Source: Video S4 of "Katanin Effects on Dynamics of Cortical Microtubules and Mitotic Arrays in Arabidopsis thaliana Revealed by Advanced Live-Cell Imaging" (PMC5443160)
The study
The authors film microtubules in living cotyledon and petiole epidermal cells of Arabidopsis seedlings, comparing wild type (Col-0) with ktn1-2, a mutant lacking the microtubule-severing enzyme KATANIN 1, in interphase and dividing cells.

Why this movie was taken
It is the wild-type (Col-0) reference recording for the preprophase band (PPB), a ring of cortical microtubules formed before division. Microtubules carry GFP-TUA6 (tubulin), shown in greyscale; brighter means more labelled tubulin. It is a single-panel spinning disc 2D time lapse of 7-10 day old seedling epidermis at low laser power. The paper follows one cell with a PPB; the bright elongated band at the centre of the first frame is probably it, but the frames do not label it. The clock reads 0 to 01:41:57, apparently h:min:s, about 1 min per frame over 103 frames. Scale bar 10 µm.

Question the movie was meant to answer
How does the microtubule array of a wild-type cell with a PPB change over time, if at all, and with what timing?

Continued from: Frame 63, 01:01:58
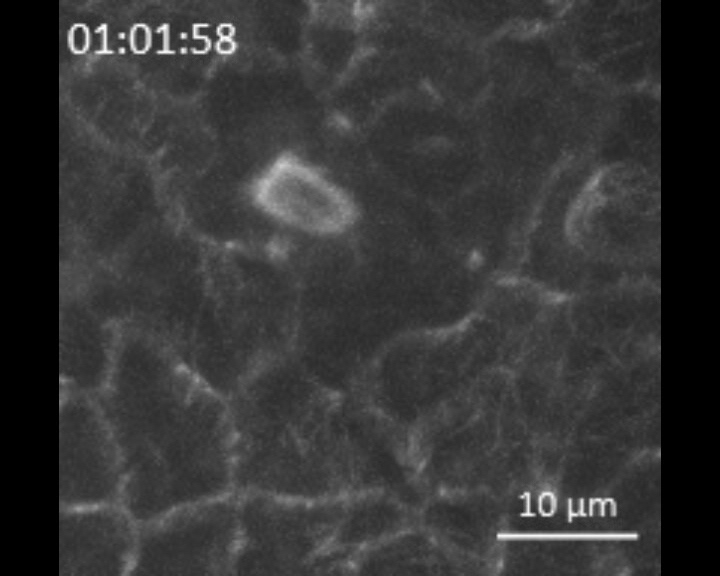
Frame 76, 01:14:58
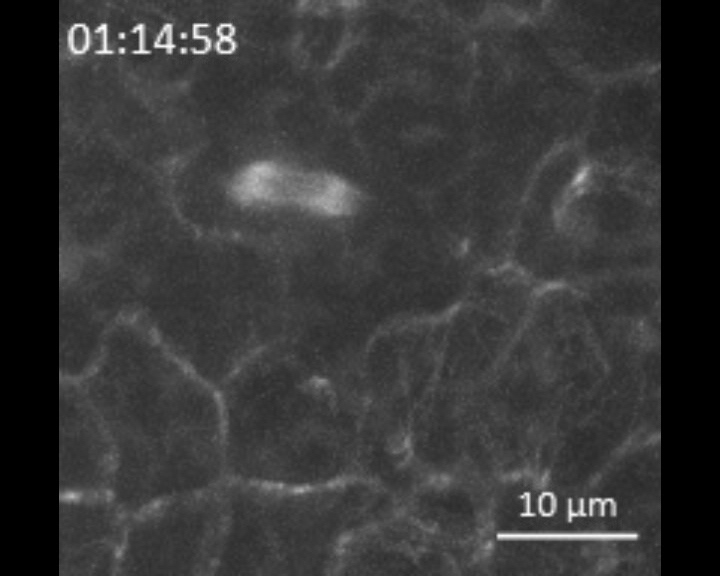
The wild-type cell has completed its spindle and is probably now in anaphase. Within two minutes the hollow prospindle fills with microtubules, and the last preprophase band (PPB) remnant at the lower side wall is gone. This probably means microtubules have entered the nuclear space after envelope breakdown, though the envelope is unlabelled.

The spindle then stays compact, about 8 µm long, until roughly 71 minutes. A small dim gap appears at its middle, probably where unlabelled chromosomes exclude microtubules, so this looks like prometaphase to metaphase. The gap widens by 73 minutes. By 75 the spindle is slimmer and about 9.5 µm long, with dense halves joined by fainter midzone fibres. Shortening kinetochore fibres and a stretching midzone would explain this, placing anaphase onset near 72–75 minutes.

The spindle also tilts some 15° from the perpendicular to the former PPB. No phragmoplast is visible, while neighbours keep their cortical arrays.

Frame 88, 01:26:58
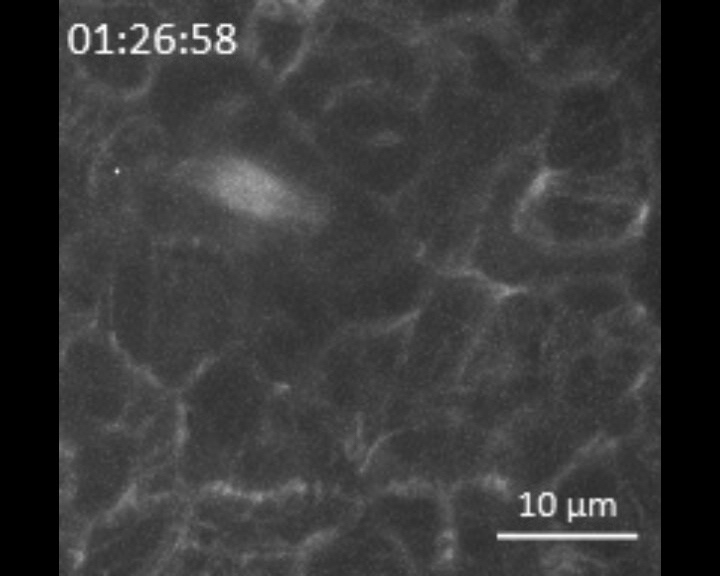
The cell finishes anaphase and probably begins building its phragmoplast, the microtubule array that assembles the new cell plate. From 75 to 79 minutes the dense spindle halves draw about 1 µm further apart, to roughly 6 µm, joined only by a thin waist. This supports my anaphase timing; the unlabelled chromatids are probably travelling with these halves.

By 81 minutes microtubules have refilled the midzone, forming a continuous array roughly 10 µm long. Tubulin signal then shifts from the ends to the centre, and by 87 minutes the middle is densest, the ends taper into faint fibres, and the array has shortened to about 5 µm while broadening from 2 to over 3 µm. Loss of polar microtubules together with midzone nucleation and growth would explain this reversal. Neighbouring views change too, so focus may add to the blur, but it hardly explains the ordered sequence.

No dark midline marking a cell plate is visible, and the array is still far narrower than the 10 µm between the former PPB ends, so this is at most an early phragmoplast. Its axis swings back from about 15° off the perpendicular to the old PPB to within about 5° by 84–87 minutes. In other plant cells spindles often tilt and are realigned during cytokinesis, possibly by microtubules probing the cortex (PMC1087477); tilt through depth could mimic this.

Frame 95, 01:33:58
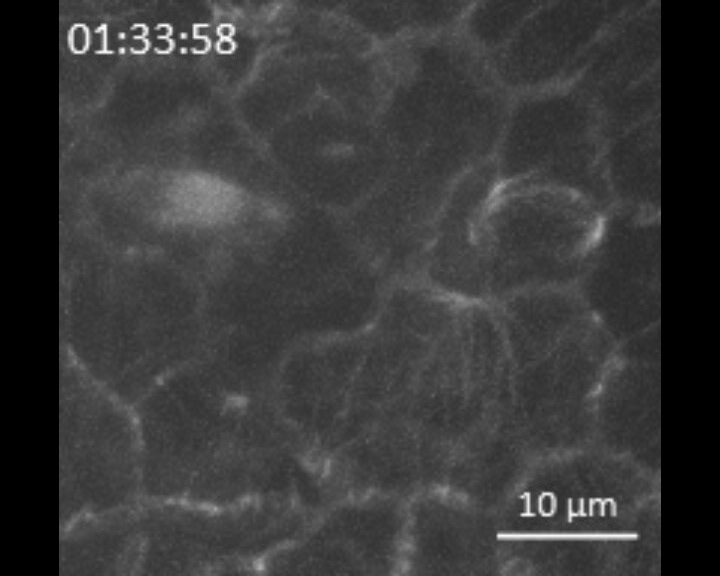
The dividing cell is probably consolidating an early phragmoplast. Between 87 and 94 minutes its dense core becomes blunter, about 6 by 4 µm, while faint fibres taper from both ends; its width stops growing at just under 4 µm from about 91 minutes. The axis appears to turn away from the perpendicular to the old PPB again, to some 10–17° off it. The core is now nearly as wide as long, so its direction is poorly defined, and tilt through depth could mimic rotation; the realignment I described may not have held. There is still no dark midline or clear expansion toward the side walls, although blur could hide a midline. Faint microtubules beyond one end arch around a dimmer area, possibly a reforming daughter nucleus.

In another cell, whose nearer dense flank has been at the edge of view since the start, dense patches persist at both sides of a looped array about 9 µm across, while its upper strands sharpen into an arch and its lower rim fades. It may be a second PPB seen obliquely. Cortical filaments below it sharpen at the same time, so a changing section probably contributes.

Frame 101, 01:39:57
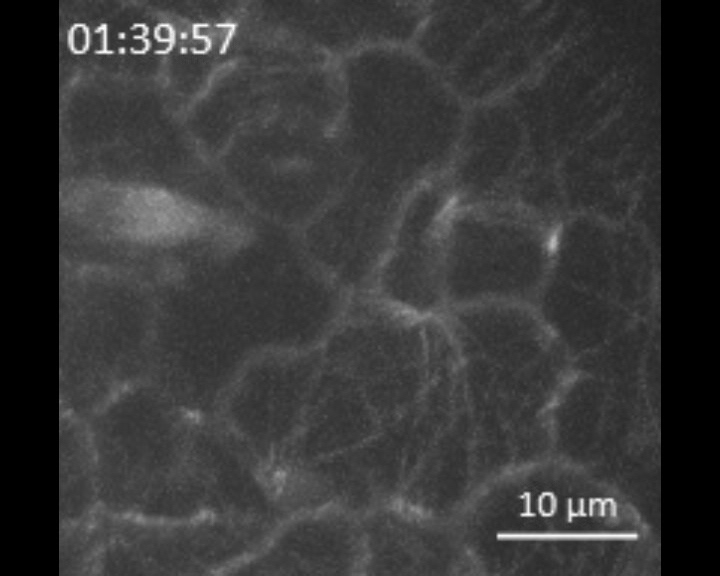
The neighbouring cell's looped array now looks more like a second preprophase band (PPB). Its curved flanks give way to two compact, dense patches about 8 µm apart, while the strands between them thin to a haze and the cell's walls come into view, with the patches on or near opposite side walls. The first PPB looked much like this when the section passed below its outer face, so a deeper cut through a ring probably explains the change. Real narrowing is possible, but the view is changing too much to tell.

The dividing cell's probable phragmoplast changes little, apart from drifting with the tissue. Its dense core, still just under 4 µm wide, and its tapering fibres stay blurred, with no dark midline or clear growth toward the side walls, so plate assembly remains unproven. Its axis shows no clear further turn within the uncertainty of so blunt an array, so it gives no evidence of renewed alignment with the old PPB site.

The interphase cell below the second PPB keeps reorganizing its cortical microtubules, with longer bundles now fanning from its corner.

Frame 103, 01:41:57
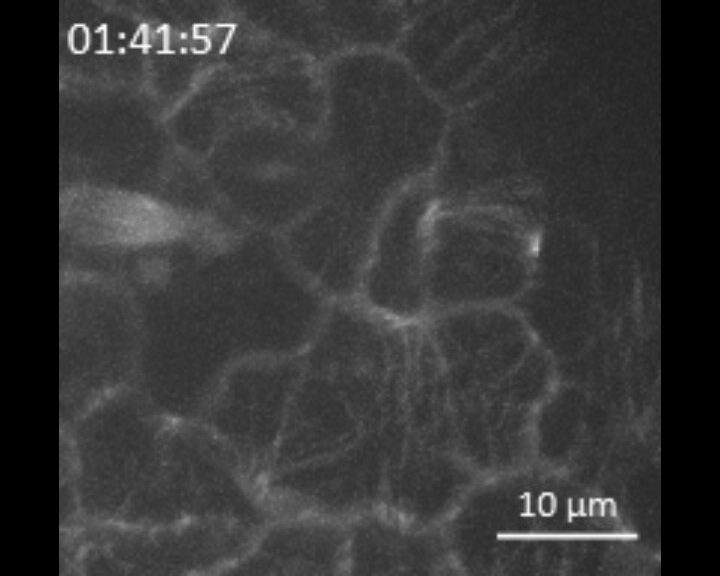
The second preprophase band (PPB) now looks more convincing. By 102 minutes its two dense patches, still about 8 µm apart on opposite side walls, are joined by several resolved, arching bundles that converge on the far patch. Their return fits a section moving back toward one face of a ring, and makes lasting loss unlikely. Cortical filaments also sharpen in the cells below and beyond, so focus contributes, though rebundling may too.

The first dividing cell, drifting toward the edge of view, keeps a dense tapered array with faint fibres along its axis. No dark midline or outward expansion appears, so the phragmoplast remains provisional and cytokinesis is not seen to finish.

Overall, this wild-type cell held its PPB for at least 57 minutes, during which the ring probably narrowed, dismantled it in about five while building a prospindle, entered probable anaphase near 72–75 minutes, and refilled its midzone from about 81. The PPB's start was not recorded, so its full lifetime is unknown.

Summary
This wild-type epidermal cell used its microtubules in sequence: a cortical preprophase band (PPB), a spindle, then probably a phragmoplast. GFP-TUA6 shows where tubulin is concentrated; PPBs are known to mark the future division site.

The PPB was already formed at 0 min and held its length of about 10 µm until at least 57 min, while its bundles kept separating and merging, probably through turnover. It probably narrowed: its side-wall patches went from 3 to about 1.7–1.9 µm wide by 50 min, and its face from 3–4 to about 2.5 µm. Its face faded at 18–24 min, but its side-wall ends stayed dense and bundles returned by 48–49 min, so a deeper optical section explains this better than breakdown. A probable perinuclear shell appeared from about 36 min. Between 57 and 62 min the PPB dismantled as the shell became a prospindle and moved about 1.5 µm into the PPB plane; it filled within two minutes. Its halves were separating by 72–75 min, probably anaphase. Microtubules refilled the midzone from 81 min and by 87 had concentrated there into a shorter, broader array. Interphase neighbours kept reorganizing their cortical arrays without dividing.

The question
Partly answered. The PPB does change: its bundles rearranged and the ring probably narrowed over at least 57 minutes, then it was lost in about five. The 0 and 7 min frames show the maintained ring; 24 min shows its persistent side-wall ends; 49 min shows the narrower ring; 58–60 min shows the middle thinning and 62 min the prospindle with only a PPB remnant. Frames at 64–75 min show spindle filling and probable anaphase.

The PPB's start is missing, so its lifetime is only a minimum. Narrowing is likely rather than proven: face and side walls agree, but the early ends are saturated, so the exact amount is uncertain, and a single drifting section can confuse width with depth. Cytokinesis is not seen to finish; the array stays just under 4 µm wide, without a midline, to the end. One cell without ktn1-2 beside it cannot show katanin's role.

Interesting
The probable perinuclear shell appeared more than 20 minutes before PPB loss and brightened as the ring vanished. This could mean the two arrays coexist, then PPB tubulin feeds the prospindle. Confidence is moderate for coexistence and low for transfer. Photoconvertible tubulin in the PPB, with a nuclear-envelope marker, would test it.

The spindle tilted about 15° from the perpendicular to the former PPB at 75 minutes, and the midzone array was back within about 5° by 84–87. In other plant cells tilted spindles are realigned during cytokinesis, perhaps by microtubules reaching the cortex (PMC1087477). Confidence is moderate for the tilt and low for a guided correction: by 93 minutes the blunt array seemed 10–17° off again, and tilt through depth could mimic rotation. Three-dimensional imaging with a persistent division-site marker such as TANGLED would test it.

A neighbouring cell carried a dense array, its nearer flank in view from the start, that resembled a second PPB by 102 minutes. If it was a PPB throughout, it lasted longer than the whole recording. Nearby cells may prepare for division close together. Confidence is moderate that it is a PPB by the end, low for its earlier identity and very low for coordination. Longer volumetric recordings of many cells, compared with random timing, would test this.

